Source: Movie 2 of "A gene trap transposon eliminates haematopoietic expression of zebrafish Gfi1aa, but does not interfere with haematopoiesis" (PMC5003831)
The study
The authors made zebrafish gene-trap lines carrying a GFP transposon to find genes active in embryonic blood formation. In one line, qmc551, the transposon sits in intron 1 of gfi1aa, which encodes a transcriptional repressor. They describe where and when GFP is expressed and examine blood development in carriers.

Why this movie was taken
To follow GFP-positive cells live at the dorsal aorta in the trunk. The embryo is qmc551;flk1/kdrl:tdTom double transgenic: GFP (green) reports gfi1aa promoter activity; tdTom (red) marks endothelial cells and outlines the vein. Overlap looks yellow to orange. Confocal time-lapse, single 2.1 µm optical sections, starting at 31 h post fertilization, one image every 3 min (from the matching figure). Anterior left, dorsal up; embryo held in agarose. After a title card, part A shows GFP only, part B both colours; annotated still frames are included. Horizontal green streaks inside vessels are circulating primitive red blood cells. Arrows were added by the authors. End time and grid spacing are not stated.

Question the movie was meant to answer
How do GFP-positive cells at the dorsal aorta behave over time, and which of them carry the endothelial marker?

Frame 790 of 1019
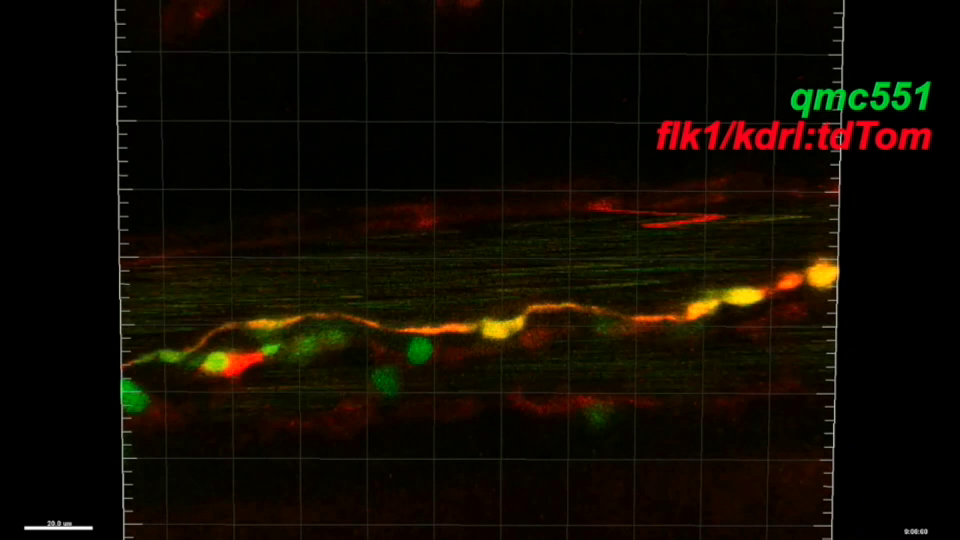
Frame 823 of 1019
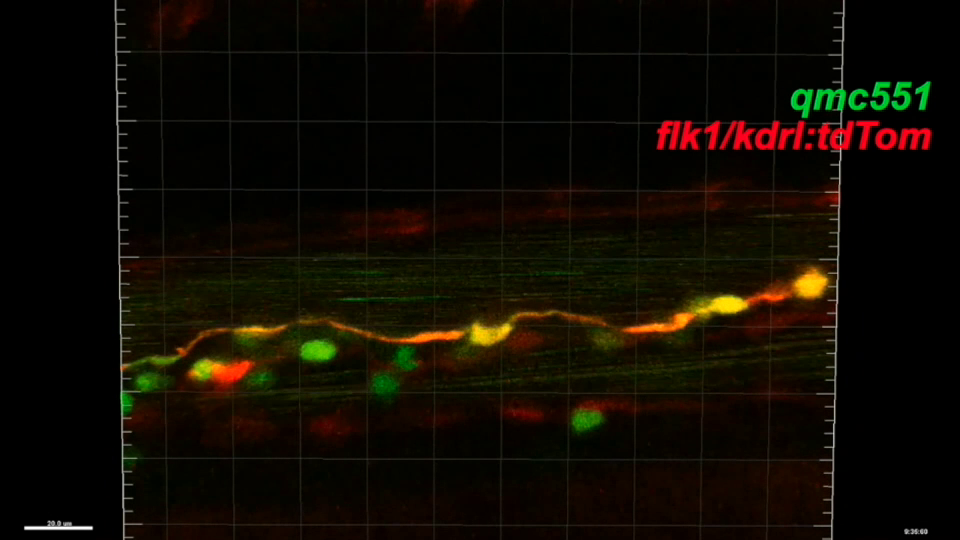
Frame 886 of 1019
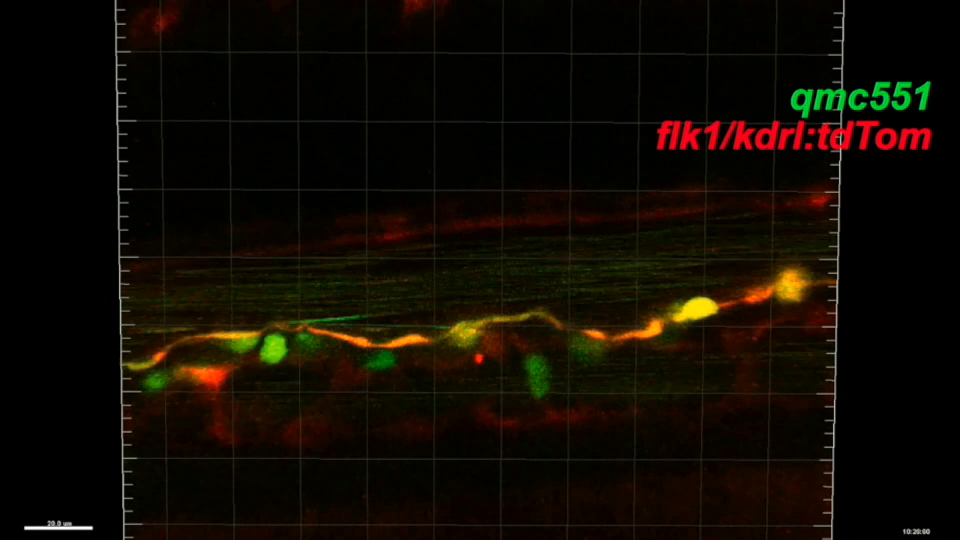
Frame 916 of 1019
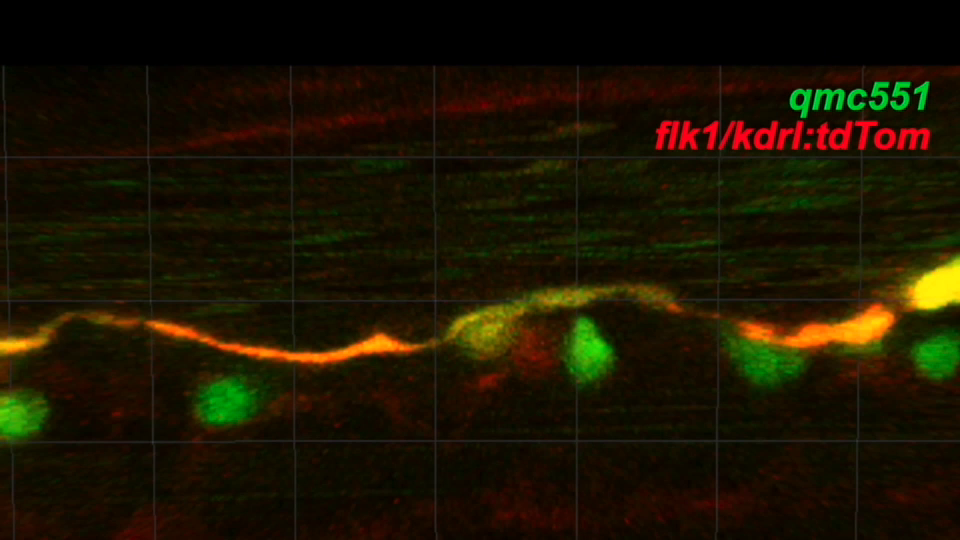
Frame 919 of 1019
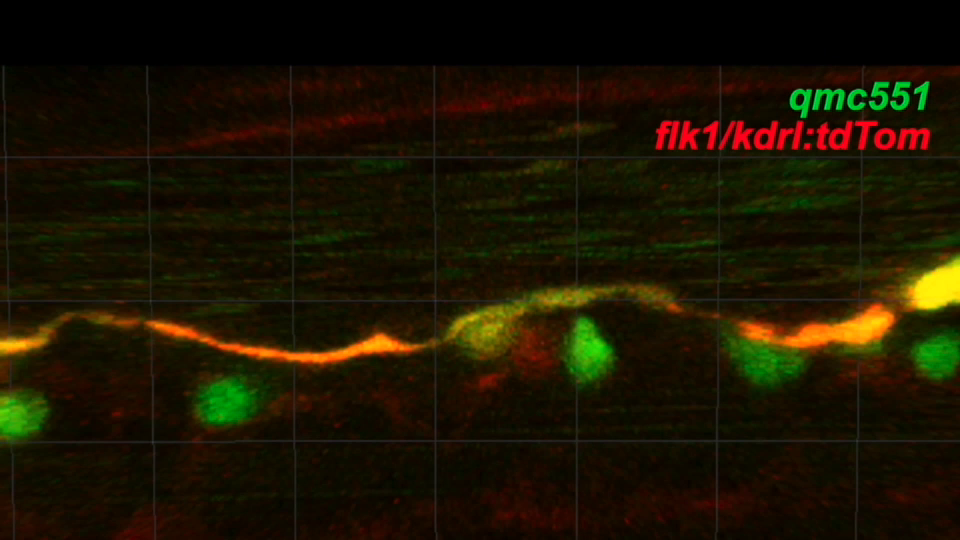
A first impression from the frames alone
The marked cell and the arch behind it shift together to a dimmer, more GFP-weighted signal. Seen: at 823-838 the marked cell is bright in both markers while the arch behind it is thin and tdTomato-rich. By 886-916 the marked body is dimmer and the arch is thicker and dim double-positive, much like the body, while the wall ahead stays tdTomato-bright with only a very thin link. The notes record the dimming and thinning link but not the joint change along the arch. Inference: body and arch may be one cell that redistributes cytoplasm posteriorly as its anterior junction weakens, giving asymmetric detachment; or a GFP-positive neighbour may be sliding under or over the arch. Tilt of the wall through the section could change both, although the sharp wall just ahead argues against a general focus loss.

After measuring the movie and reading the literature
Wall behind a departing blood-forming cell turns green-rich
In one fish embryo, as a blood-forming cell sinks out of the floor of the aorta, a separate stretch of wall about 20 µm behind it turns green-rich first, the wall in between fills about half an hour to an hour later, and only about then does the cell itself dim; whether this is a second cell or a shift of the imaging plane cannot be told.

What cannot be tested comes first. This is one arch in one embryo, filmed in a single 2.1 µm plane. There is no z-stack, junction marker or single-cell label, so the identity of the changing wall is not shown. Two tests of my preferred reading failed: a steady front moving towards the cell, and two layers across the wall.

The movie follows a haemogenic endothelial cell bending out of the aortic floor. The first reader saw the body and the arch behind it change marker balance together and suggested one cell moving cytoplasm backwards. I traced the wall through every distinct time point I could separate and measured both colours.

The arch does change. Eight to twelve micrometres behind the body centre, GFP nearly doubles while unsaturated tdTomato stays flat, and the ratio goes from 0.54 to 0.94. The two near-arch bins rise most of 19 along the wall, although 18 of 19 rise a little. At the end, arch and body have similar ratios.

They do not change together. The crest, about 20 µm behind, is already GFP-rich by frames 825-839, with low-ratio wall between it and the body until about 865. The gap then fills quickly, passing 0.65 by frame 877, and the body dims over the same period. The body's own colour change is mostly clipped tdTomato in the display.

The order argues against cytoplasm spreading from the body. Two readings remain close. In one (about 42%), a GFP-rich neighbour comes to lie over the departing cell as the floor closes; the bulge on the luminal side, seen by eye, fits. In the other (about 37%), tilt or drift brings another part of the wall, perhaps the same cell's rim, into the section. Two-way growth, a stall and a fast final fill, axial drift of about 24 µm and non-conserved GFP all allow this; the mostly preserved sharpness of the wall on either side argues only against gross focus loss.

The source paper states that the endothelium closes above such cells and marks this wall in the final still. Fig. 1O,P shows only an earlier time point; the Fig. S2 image could not be opened. Neighbours sealing the floor are already described, most closely in PMC6105311, also PMC11136496. What is left is the order and marker ratio in this single event. No repeat was seen by eye in two unmatched recordings.

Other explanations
1. Tilt or drift brings another part of the wall, perhaps a lateral rim of the same cell, into the 2.1 µm section: about 37%. For: two-way growth, stall and fast final fill; axial drift; venous red contrast changes (SD 10 to 20); GFP not conserved. Against: anterior and posterior wall edges keep most of their tdTom sharpness (88.8 to 79.6; 69.5 to 63.1), so no gross focus loss, though a local tilt is not excluded.
2. Cytoplasm of one cell spreads backwards (the first reader's idea): about 10%. For: matching final ratio; body loss coincides with near-arch gain. Against: the crest lights up before the near arch, with low-ratio wall between.
3. GFP rises in place in the arch: about 9%. For: the gap ratio climbs gradually, 0.57 to 0.84 over 869-899, and 18 of 19 wall bins rise slightly. Against: the near-arch rise far exceeds the others.
4. Saturation or bleaching alone: about 2% for the arch (tdTom flat, unsaturated); it does explain most of the body's colour change.

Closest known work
Nearest: PMC6105311 (Lancino 2018, passages opened): anterior and posterior neighbours move over the poles of the emerging cell, extend filopodia and seal the floor before release; a narrow foot is the last link. Same: wall closing over a cup-shaped cell, thin last link. Differs: no gfi1aa reporter or marker-ratio timing.
PMC11136496 (Torcq 2024, passages opened): endothelial neighbours are interpreted to crawl over pol- cells; those never form a crescent, whereas this cell does.
PMC5003831 (source, passages opened): closure stated, not analysed.
Left as new: only the order and ratios in this one arch; a GFP-rich closing wall would be new if shown to be a separate cell.

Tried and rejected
Steady forward advance of the patch: rejected on re-run; my earlier 55 px values for 795-821 sat on the edge of the search window. Posterior-wall landmark as a second reference: unreliable, it jumps between features (about 147 to 125 px), so motion is measured relative to the body only. GFP conservation: not conserved, inconclusive in one plane. Cross-wall layering: control wall gives the same or larger offset. Gross focus loss: not supported, though edges soften about 10%. Body colour shift: mostly clipping. Another double-positive cell at the front of the same movie: no comparable sequence by eye. Part A and Movie 3B: same recording, no independent support.

